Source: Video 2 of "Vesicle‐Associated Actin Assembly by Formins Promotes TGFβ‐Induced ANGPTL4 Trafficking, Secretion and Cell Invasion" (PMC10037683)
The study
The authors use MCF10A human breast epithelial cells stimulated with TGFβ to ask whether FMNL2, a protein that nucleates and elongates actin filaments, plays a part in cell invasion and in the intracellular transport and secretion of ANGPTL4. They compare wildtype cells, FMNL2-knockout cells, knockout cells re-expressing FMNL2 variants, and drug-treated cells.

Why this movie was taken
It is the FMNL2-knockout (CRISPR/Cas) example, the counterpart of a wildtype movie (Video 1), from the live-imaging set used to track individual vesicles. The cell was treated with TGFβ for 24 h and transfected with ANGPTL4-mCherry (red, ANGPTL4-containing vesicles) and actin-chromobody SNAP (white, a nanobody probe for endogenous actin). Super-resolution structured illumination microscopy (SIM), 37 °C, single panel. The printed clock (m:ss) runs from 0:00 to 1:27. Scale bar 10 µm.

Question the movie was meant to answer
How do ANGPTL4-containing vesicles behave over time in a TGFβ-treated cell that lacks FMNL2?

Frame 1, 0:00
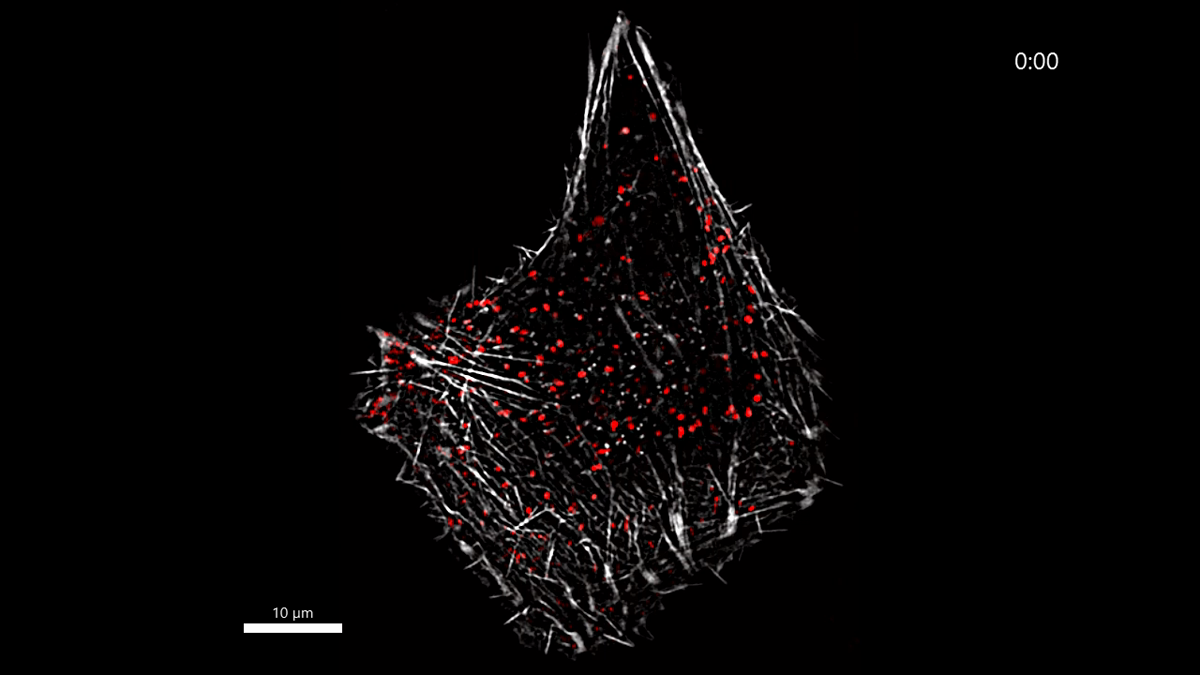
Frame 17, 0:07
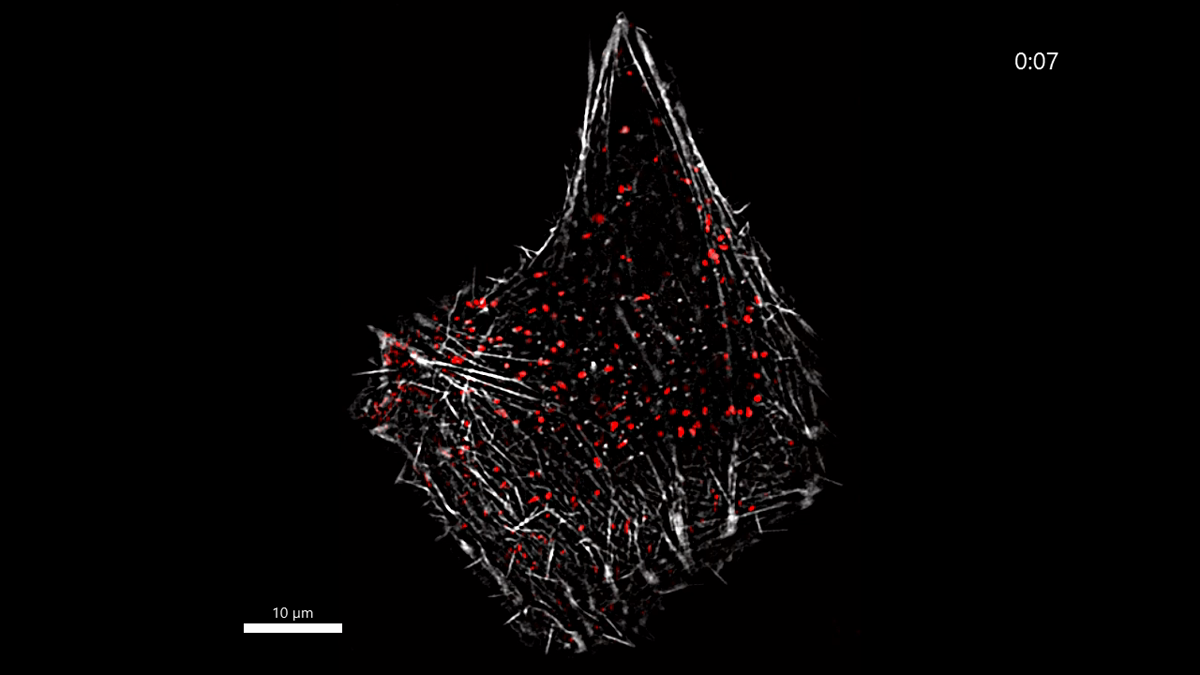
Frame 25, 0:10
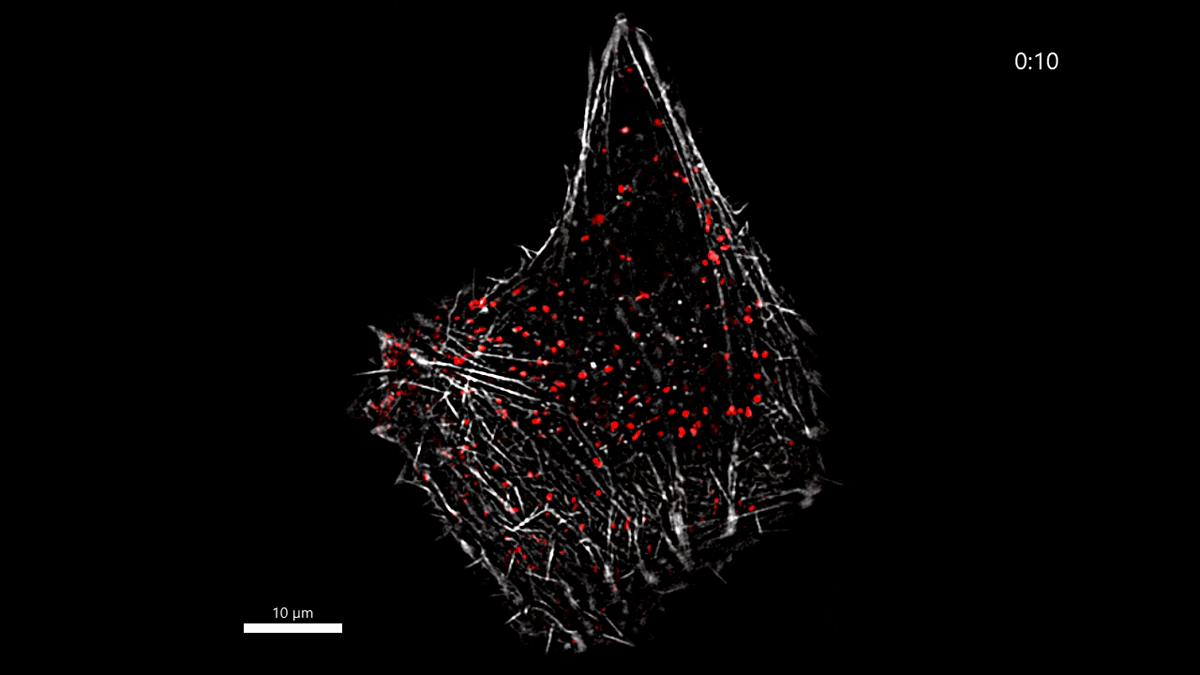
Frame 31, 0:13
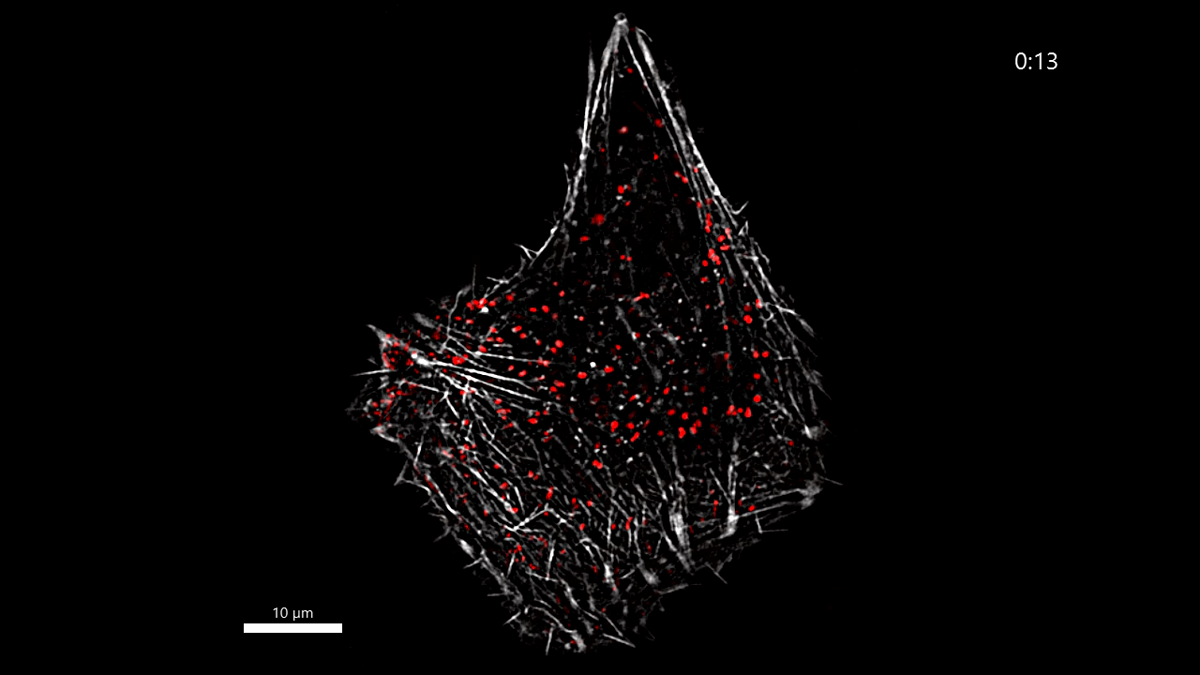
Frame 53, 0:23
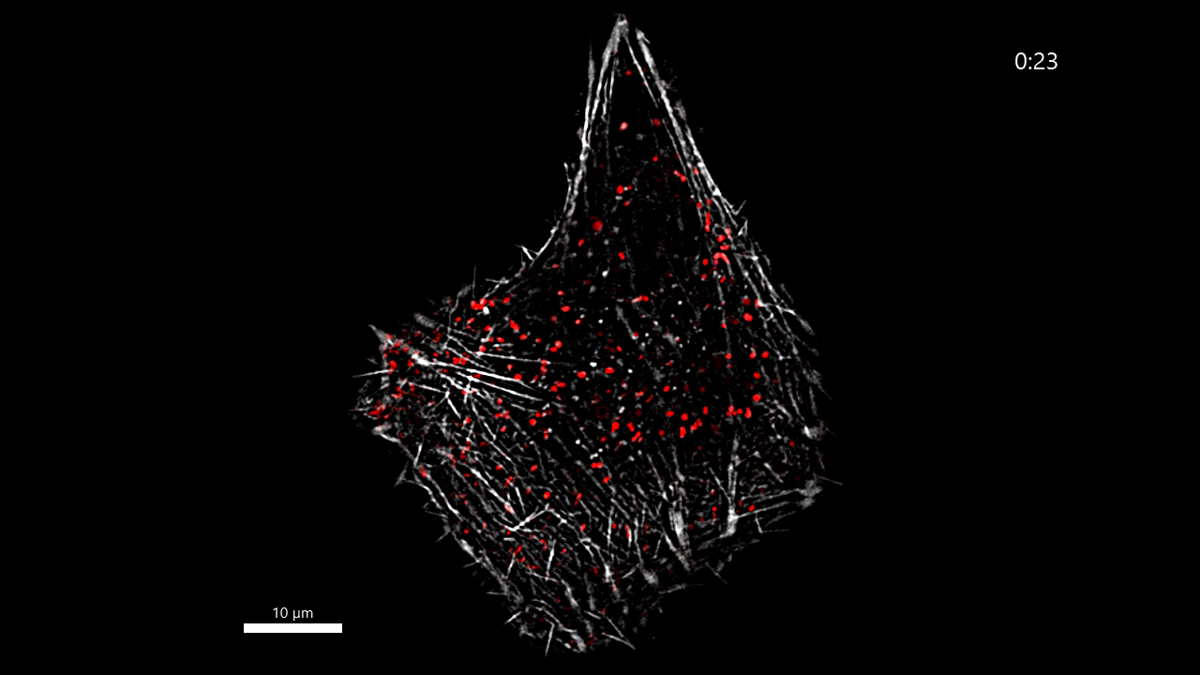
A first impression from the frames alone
Fast ANGPTL4 runs are rarer without FMNL2, but the runs that occur keep motor-like speed. Seen/measured: most vesicles barely move, yet a few run 2-3 µm at about 0.6-1 µm/s. Moves over 1 µm in 3 s occur at 2.1 per 1000 vesicle-seconds, against 5.6 in the wildtype Video 1 cell measured the same way. Established: 0.5-1 µm/s fits microtubule motors. Inference: FMNL2 may help carriers start or sustain runs (release from a tether, exit from actin cages, motor engagement) rather than set their speed. That is a narrower claim than 'impaired trafficking'. It rests on one cell per genotype.

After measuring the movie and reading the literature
Without FMNL2, vesicles run less often, similar speed
In one cell lacking the actin-building protein FMNL2, cargo vesicles made directed runs about half as often per vesicle as in one normal cell, at about the same peak speed; because the knockout cell also holds more vesicles, two cells cannot show whether runs start less often or whether extra parked vesicles dilute the average.

What cannot be tested comes first: there is one knockout and one wildtype cell, no whole-cell rescue movie, and no microtubule or motor label. Everything below describes two cells.

Vesicles in both mostly jiggle in place and now and then make a directed run. The frequency claim holds for this pair. Counting moves over 1 µm within 12 s, with no speed cut, the knockout makes 71 and the wildtype 83, which is 6.1 and 11.9 per 1000 vesicle-seconds, ratio 0.51 (0.35-0.73). With a threshold like the reader's the rates are 1.8 and 5.8, close to those reported, though they change several-fold with linking distance. Frozen vesicles, injected runs and density thinning argue against a tracking cause.

The speed claim holds in a weaker form. Comparing only fast moves partly guarantees equal speeds. Without the cut, median peak speed is 0.36 against 0.38 µm/s, ratio 0.95 (0.78-1.15), so a 20% drop is not excluded. Runs average 0.4-0.6 µm/s, below the claimed 0.6-1. Against a pure frequency effect, bouts are 12% shorter, the deficit deepens at higher speed cuts and episode speed is 9% lower at one setting.

The cause stays open. The knockout cell holds more vesicles, and total excursions per cell are close, 69 and 81 per minute. Treating the extra vesicles as wholly static predicts 7.1 per 1000, near the observed 6.1. The paper reports such accumulation. But dilution is not the whole account: bright vesicles make fewer excursions outright, 36 against 61, and the extra vesicles are not mainly bright. That leaves room for the reader's idea that FMNL2 helps runs start or last, and for ordinary difference between a triangular, fibre-rich cell and a radial one. No mechanism is seen; other vesicles move fast without microtubules.

The source paper already shows fewer fast tracks, lower average speed, shorter tracks and more vesicles in ten cells per genotype, with rescue. Fig. S2 uses the same averages for wildtype cells with and without TGFβ. In what I read, run rate and run speed are never separated, although the text speaks of vesicle speed, and the Discussion already raises motor dissociation. The split is established for kinesin knockouts, and formins are known to affect stop-and-go caveolin vesicles.

Re-analysing the authors' existing wildtype, knockout and rescue recordings, cell by cell, for runs per cell, runs per vesicle by brightness, run speed and pause time would settle it. Equal runs per cell would favour accumulation; fewer would favour a role in starting runs.

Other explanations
1. FMNL2 helps carriers start or sustain runs (release from a tether, exit from actin, motor engagement), the first reader's claim. About 28%. For: peak speed ratio 0.95 while frequency halves; bouts 12% shorter; bright-vesicle excursions fall outright, 36 against 61. Against: no deficit seen in mid-bright vesicles (29 against 19, wide interval); whole-cell totals nearly equal; no microtubule, motor or tether imaged; 1 cell each.
2. Cell-to-cell difference in shape, height, focal plane or actin, unrelated to FMNL2. About 25%. For: triangular KO cell rich in stress fibres against a radial WT cell; KO fast-step fraction halves within the movie; Fig. 4c spreads overlap. Against: the paper's 10 cells per genotype with rescue go the same way.
3. General slowing of all movement. About 5%. For: KO/WT ratio falls with the speed cut; episode speed down 9%. Against: peak-speed ratio 0.95, not significant.
4. Tracking artefact. About 2% for the frequency difference: frozen-vesicle control, injection and thinning reject it. It does strongly affect absolute rates and the fastest tail.

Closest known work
Nearest: PMC10037683 (source, opened). Same cells and cargo; slower average tracks and more vesicles in KO. Left as new: in 1 KO and 1 WT cell, excursions halve per vesicle while peak speed is within error.
PMC8800513 (opened): caveolin-1 vesicles 'dwelling' and 'go and dwelling'; formin inhibition or FHOD1/Dia1 knockdown lowers mean vesicle speed. Same: formin loss, stop-and-go, averaged Imaris speed. Differs: other cargo and formins, vesicle number falls; no run speed apart from run rate in the passages read.
PMC7710357 (opened): Rab6 vesicles in kinesin knockouts; number of runs analysed apart from run speed; KIF5B loss cuts runs while residual runs are faster; control populations near 1.2 and 1.7 µm/s. Same: the split itself. Differs: motor, not formin; speeds 2-3 times those here.
PMC4750819 (opened): c-Src vesicles keep moving, faster but randomly, without microtubules, so 0.5 µm/s does not by itself prove microtubule motors.
PMC5575334 (opened, passages): FMNL2/3 loss impairs VSV-G transport; no run kinetics in the passages returned.
PMC11245118 (opened, passages): formin INF2 changes organelle size and motility.

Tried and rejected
A first red mask that leaked white actin gave over 600 false spots and was replaced. The thresholded speed comparison was dropped as evidence for equal speed because the cut largely fixes the answer; replaced by uncut excursions. Density: thinning KO changes nothing. Frozen-vesicle null and injected runs: the tracker is not the cause. Link limit 1.0 µm: false links rise and the ratio moves to about 0.5-0.65, not used. My own first reading, that an added pool of BRIGHT static vesicles explains everything, failed: the excess is in all brightness classes and bright vesicles make fewer excursions outright; lowered from 50% to 40% and widened to extra stationary vesicles in general. 'Dim and mid vesicles are unaffected' was also withdrawn: their intervals are too wide. Searches for a formin effect on run frequency apart from speed found no match for FMNL2.

